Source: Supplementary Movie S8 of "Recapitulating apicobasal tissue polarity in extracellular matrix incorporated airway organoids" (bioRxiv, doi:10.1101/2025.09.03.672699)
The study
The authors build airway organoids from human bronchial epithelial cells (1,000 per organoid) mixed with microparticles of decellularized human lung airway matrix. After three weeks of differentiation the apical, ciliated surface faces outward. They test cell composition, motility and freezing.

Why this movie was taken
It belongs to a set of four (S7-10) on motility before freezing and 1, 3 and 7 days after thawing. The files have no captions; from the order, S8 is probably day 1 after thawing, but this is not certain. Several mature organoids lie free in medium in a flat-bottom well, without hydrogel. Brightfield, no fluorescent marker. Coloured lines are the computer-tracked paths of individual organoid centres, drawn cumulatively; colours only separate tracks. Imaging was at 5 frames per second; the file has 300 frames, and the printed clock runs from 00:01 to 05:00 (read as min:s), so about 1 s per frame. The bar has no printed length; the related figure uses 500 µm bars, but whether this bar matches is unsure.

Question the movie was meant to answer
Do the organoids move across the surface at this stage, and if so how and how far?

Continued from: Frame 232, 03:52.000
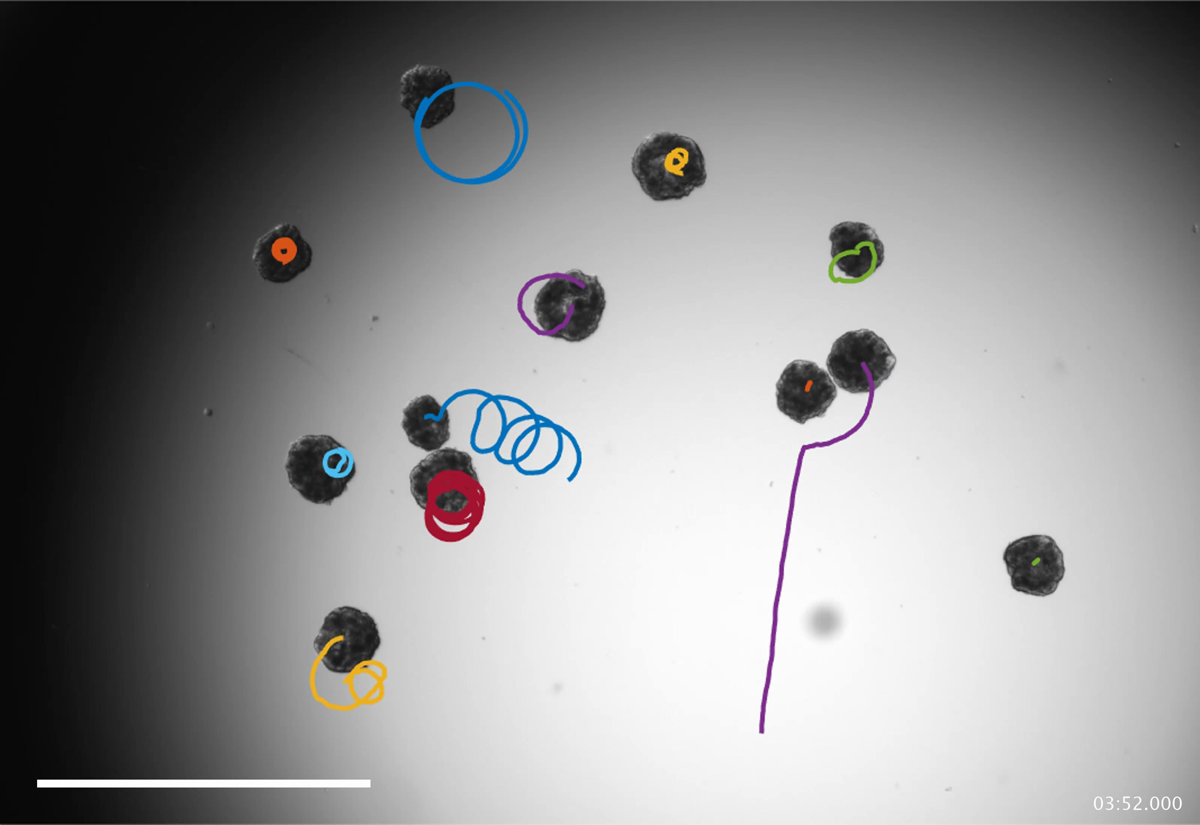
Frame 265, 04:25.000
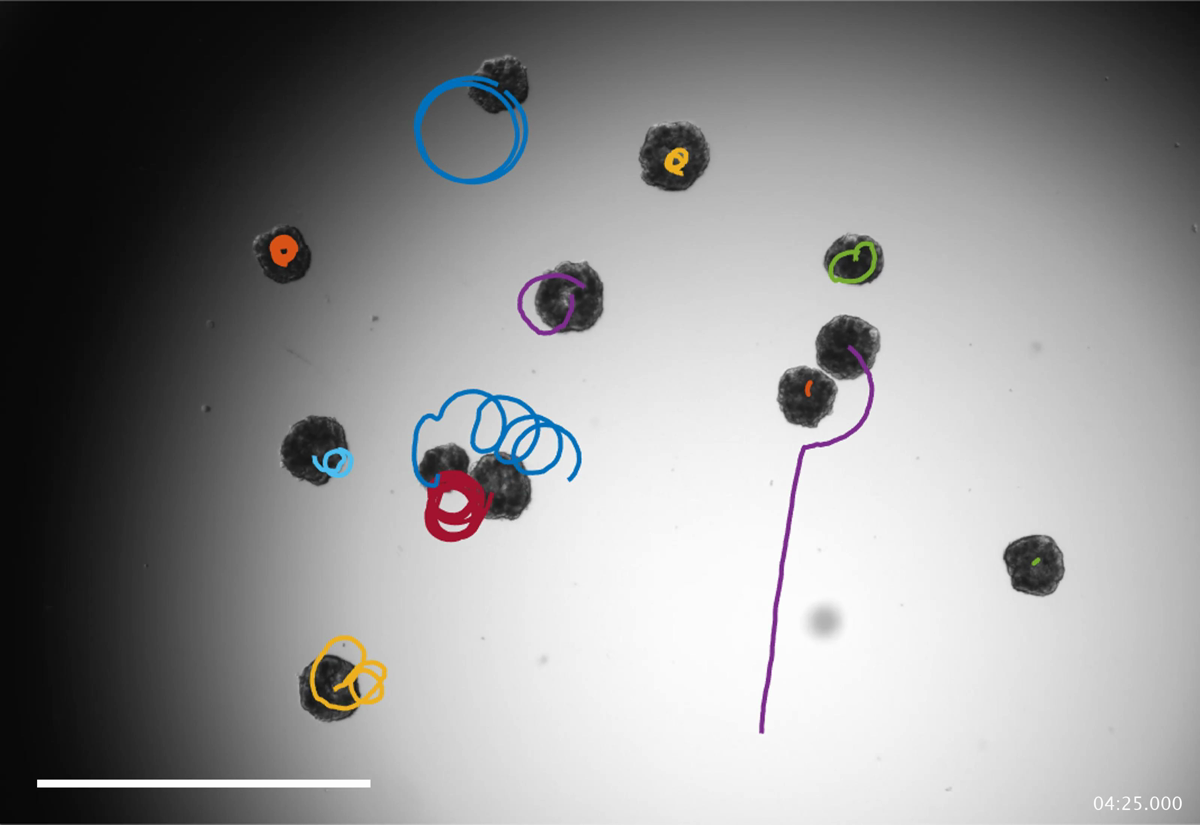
The two closest organoids go from passing each other to turning together. The smallest first runs down the flank of its neighbour's loop while its body is still turned slightly backward, then resumes counterclockwise rotation and slows sharply as it hooks into the orbit's edge. It travels nearly two diameters in all. The fastest goes round it through about three-fifths of a lap at its early pace, covering over two diameters, but its spin drops from about 11° to 7° per second, so its orbit widens on the side away from the smallest. Its thrust therefore persists while its turning is resisted. They stay within a small gap throughout and end rim to rim, so contact or drag in the gap probably opposes the fastest one's torque; fading ciliary output is unlikely at unchanged speed.

The blocked organoid gains about a third of its diameter, turning about a quarter-right-angle with its path while its heading swings well past the original. That fits contact turning the body; the neighbour edges away slightly and is itself dragged round counterclockwise.

The lowest bends back clockwise across its old path. The large organoid left of the close pair draws away from its small loop, its spin slightly slower than before, so its turning bias has probably weakened a little.

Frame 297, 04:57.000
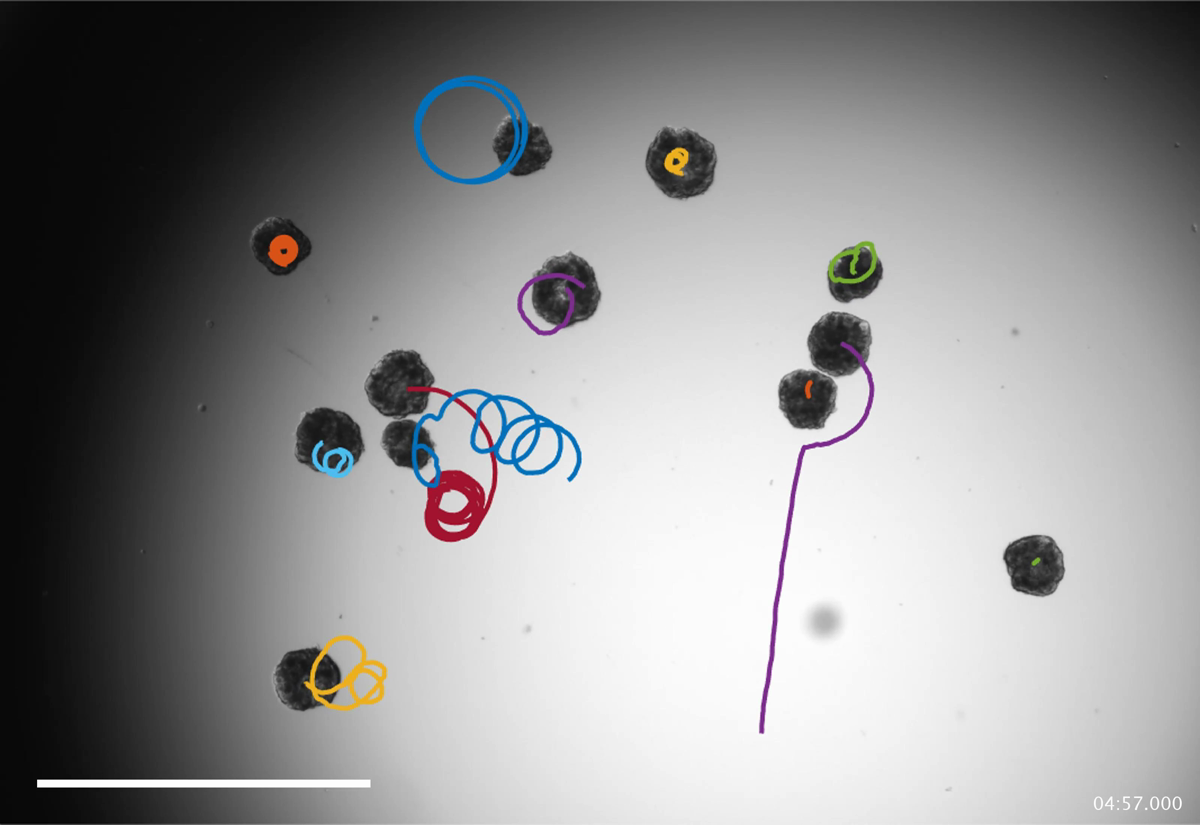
The fastest and smallest organoids now move as one body. From about 04:25 the pair turns counterclockwise at about 3.5° per second, and both tissues rotate at that same rate with the same faces held together, where the fastest alone had spun at 11° and the smallest at 6°. The fastest therefore leaves its loop and sweeps around the smallest through nearly a third of a turn in 32 s, covering about two and a half diameters, somewhat faster than its early pace, while the smallest travels only about one. Thrust clearly persists in the fastest; what it loses is independent rotation. Adhesion, shared mucus or tight drag at the contact could lock the pair, and brightfield cannot tell them apart, but the influence now runs both ways.

The blocked organoid and its neighbour also behave as a locked pair, rotating together by only about 10° while the blocked one gains barely an eighth of its diameter. The slow mover ahead closes on it, so crowding may add to the slowing. The one near the dark corner retraces its ring.

So ciliary motility is present but uneven, and contact as well as beating sets the distance covered.

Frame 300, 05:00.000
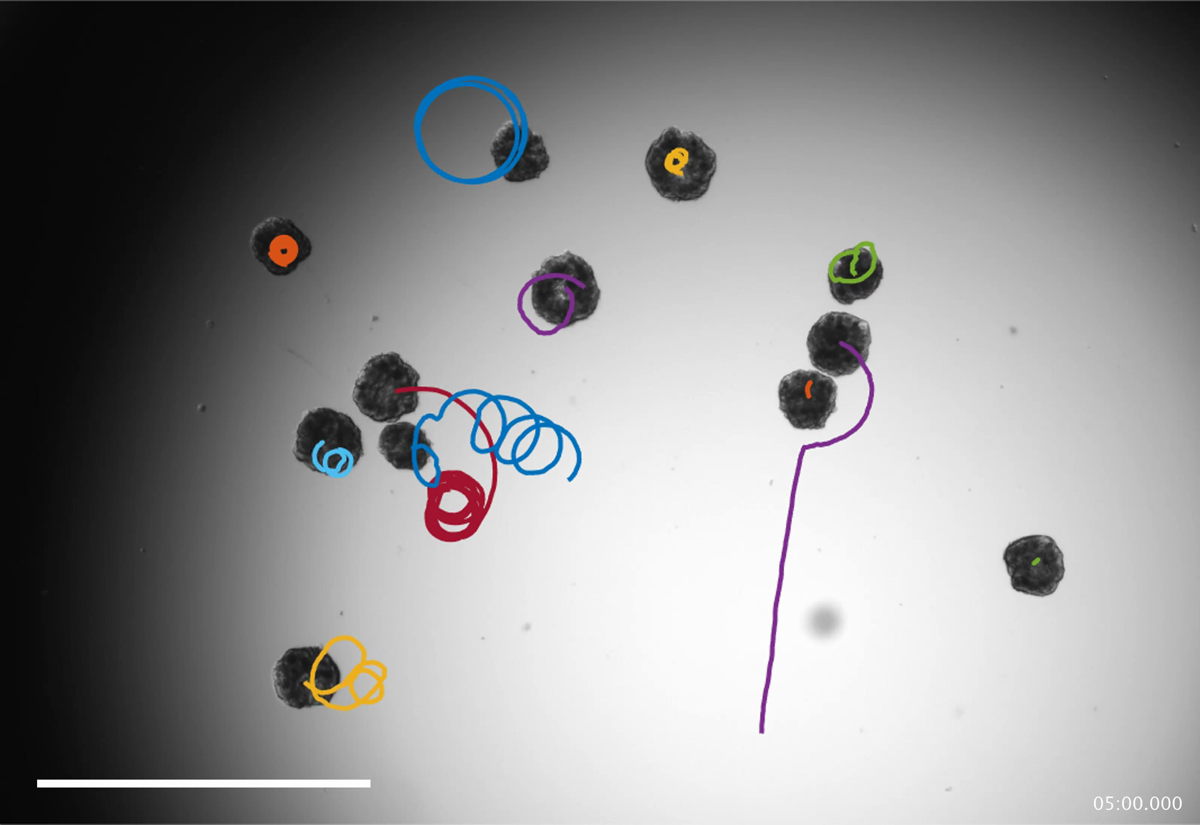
The fastest organoid keeps its thrust to the end, sweeping around the smallest one's rim and covering about a fifth of its diameter in 3 s. Its heading still bends slightly counterclockwise and the separation from its smaller neighbour barely changes, as expected while the two stay joined as a pair. It is also closing on the third organoid of the cluster, though they do not touch. The smallest creeps forward well below its free pace, probably because its partner still constrains it. The blocked organoid has practically stopped, while the one near the dark corner follows its ring.

Over five minutes, then, ten of the twelve organoids travel or spin on their own, but their ciliary output is poorly measured by displacement: the fastest has travelled about twenty diameters yet ends under two from its start, whereas the straight mover ends about six away. Several others spin steadily through one to three turns while hardly leaving their place. The organoid at the far right does neither, and this movie alone cannot attribute such differences to freezing.

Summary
Each organoid is an airway epithelium whose outward-facing multiciliated cells should act as motors. Cilia are not resolved, so this is inferred from self-sustained, individually different movement. Thrust moves the tissue, while uneven or off-centre strokes turn it. Ten of the twelve intact organoids travelled or spun on their own, each turning its body along with its path. The fastest closed a counterclockwise loop in just over half a minute and repeated it for about seven laps. One near the dark corner took a little over two minutes per wide clockwise lap. Another ran almost straight until it met a nearly still neighbour around 01:27, then crept round it with much the same face inward, slowing to a near stop by 05:00. One organoid stopped completely from about 02:06 to 02:51, then resumed its old spin. The smallest rotated at a steady 6° per second when clear of neighbours but was slowed and deflected at each close pass by the fastest. From about 04:25 those two rotated together as one body. Beating therefore seems to supply persistent drive, while contact or nearby fluid redirects it.

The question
Yes, organoids move across the surface at this stage, but unequally. By 00:51 the paths include tight loops, wide arcs, rotation nearly in place and a straight run. By 05:00 the straight mover lies about six diameters from its start. The fastest lies under two away after travelling about twenty. Two organoids barely travelled, one shifting only slightly when pushed. The movie answers how and how far clearly in body diameters, but only partly overall. Absolute distances need a confirmed scale, centre tracks miss spin, and ciliary beating is unseen. The companion movies S7, S9 and S10 also show loops, arcs and slow movers, so this range is not peculiar to S8. Recovery after thawing needs measurements compared across all four, and this movie's day-1 label is itself inferred.

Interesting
1. Both turning directions occur and persist: the fastest runs counterclockwise, the dark-corner organoid clockwise. Each tissue may settle its own ciliary pattern without a shared handedness. In other motile constructs grown from human airway cells, circular movers had more polarized cilia than straight movers [PMC10811512]. I am confident of the mixture, less of its cause. Live cilia imaging, then flipping organoids over and retracking them, would test it.

2. An organoid can switch its movement off or alter it with no neighbour touching it. One stalled without any rotation for about 45 s and restarted at nearly its old rate; the lowest, alone, alternates between faster and slower spin and leaves its tight loop between 02:09 and 02:28. A floor or mucus attachment could hold and release a tissue, tilting could bring different cilia near the floor, or beating could change. Confidence in the events is high, in any cause low. Beat-frequency maps during a stall would separate them.

3. Organoids in contact can lock together within seconds without visible fusion. The fastest and smallest lose their separate spins of 11° and 6° per second and turn jointly at about 3.5°; the blocked pair also ends up rotating together. Immature airway spheroids adhered within about two hours of pairing [PMC12467051], but whether ciliated outer surfaces adhere, share mucus or are held by fluid drag is uncertain here. The locking is clear. Bead-tracked flow, mucus removal, cilia-inhibited partners and hours of contact would test the cause.

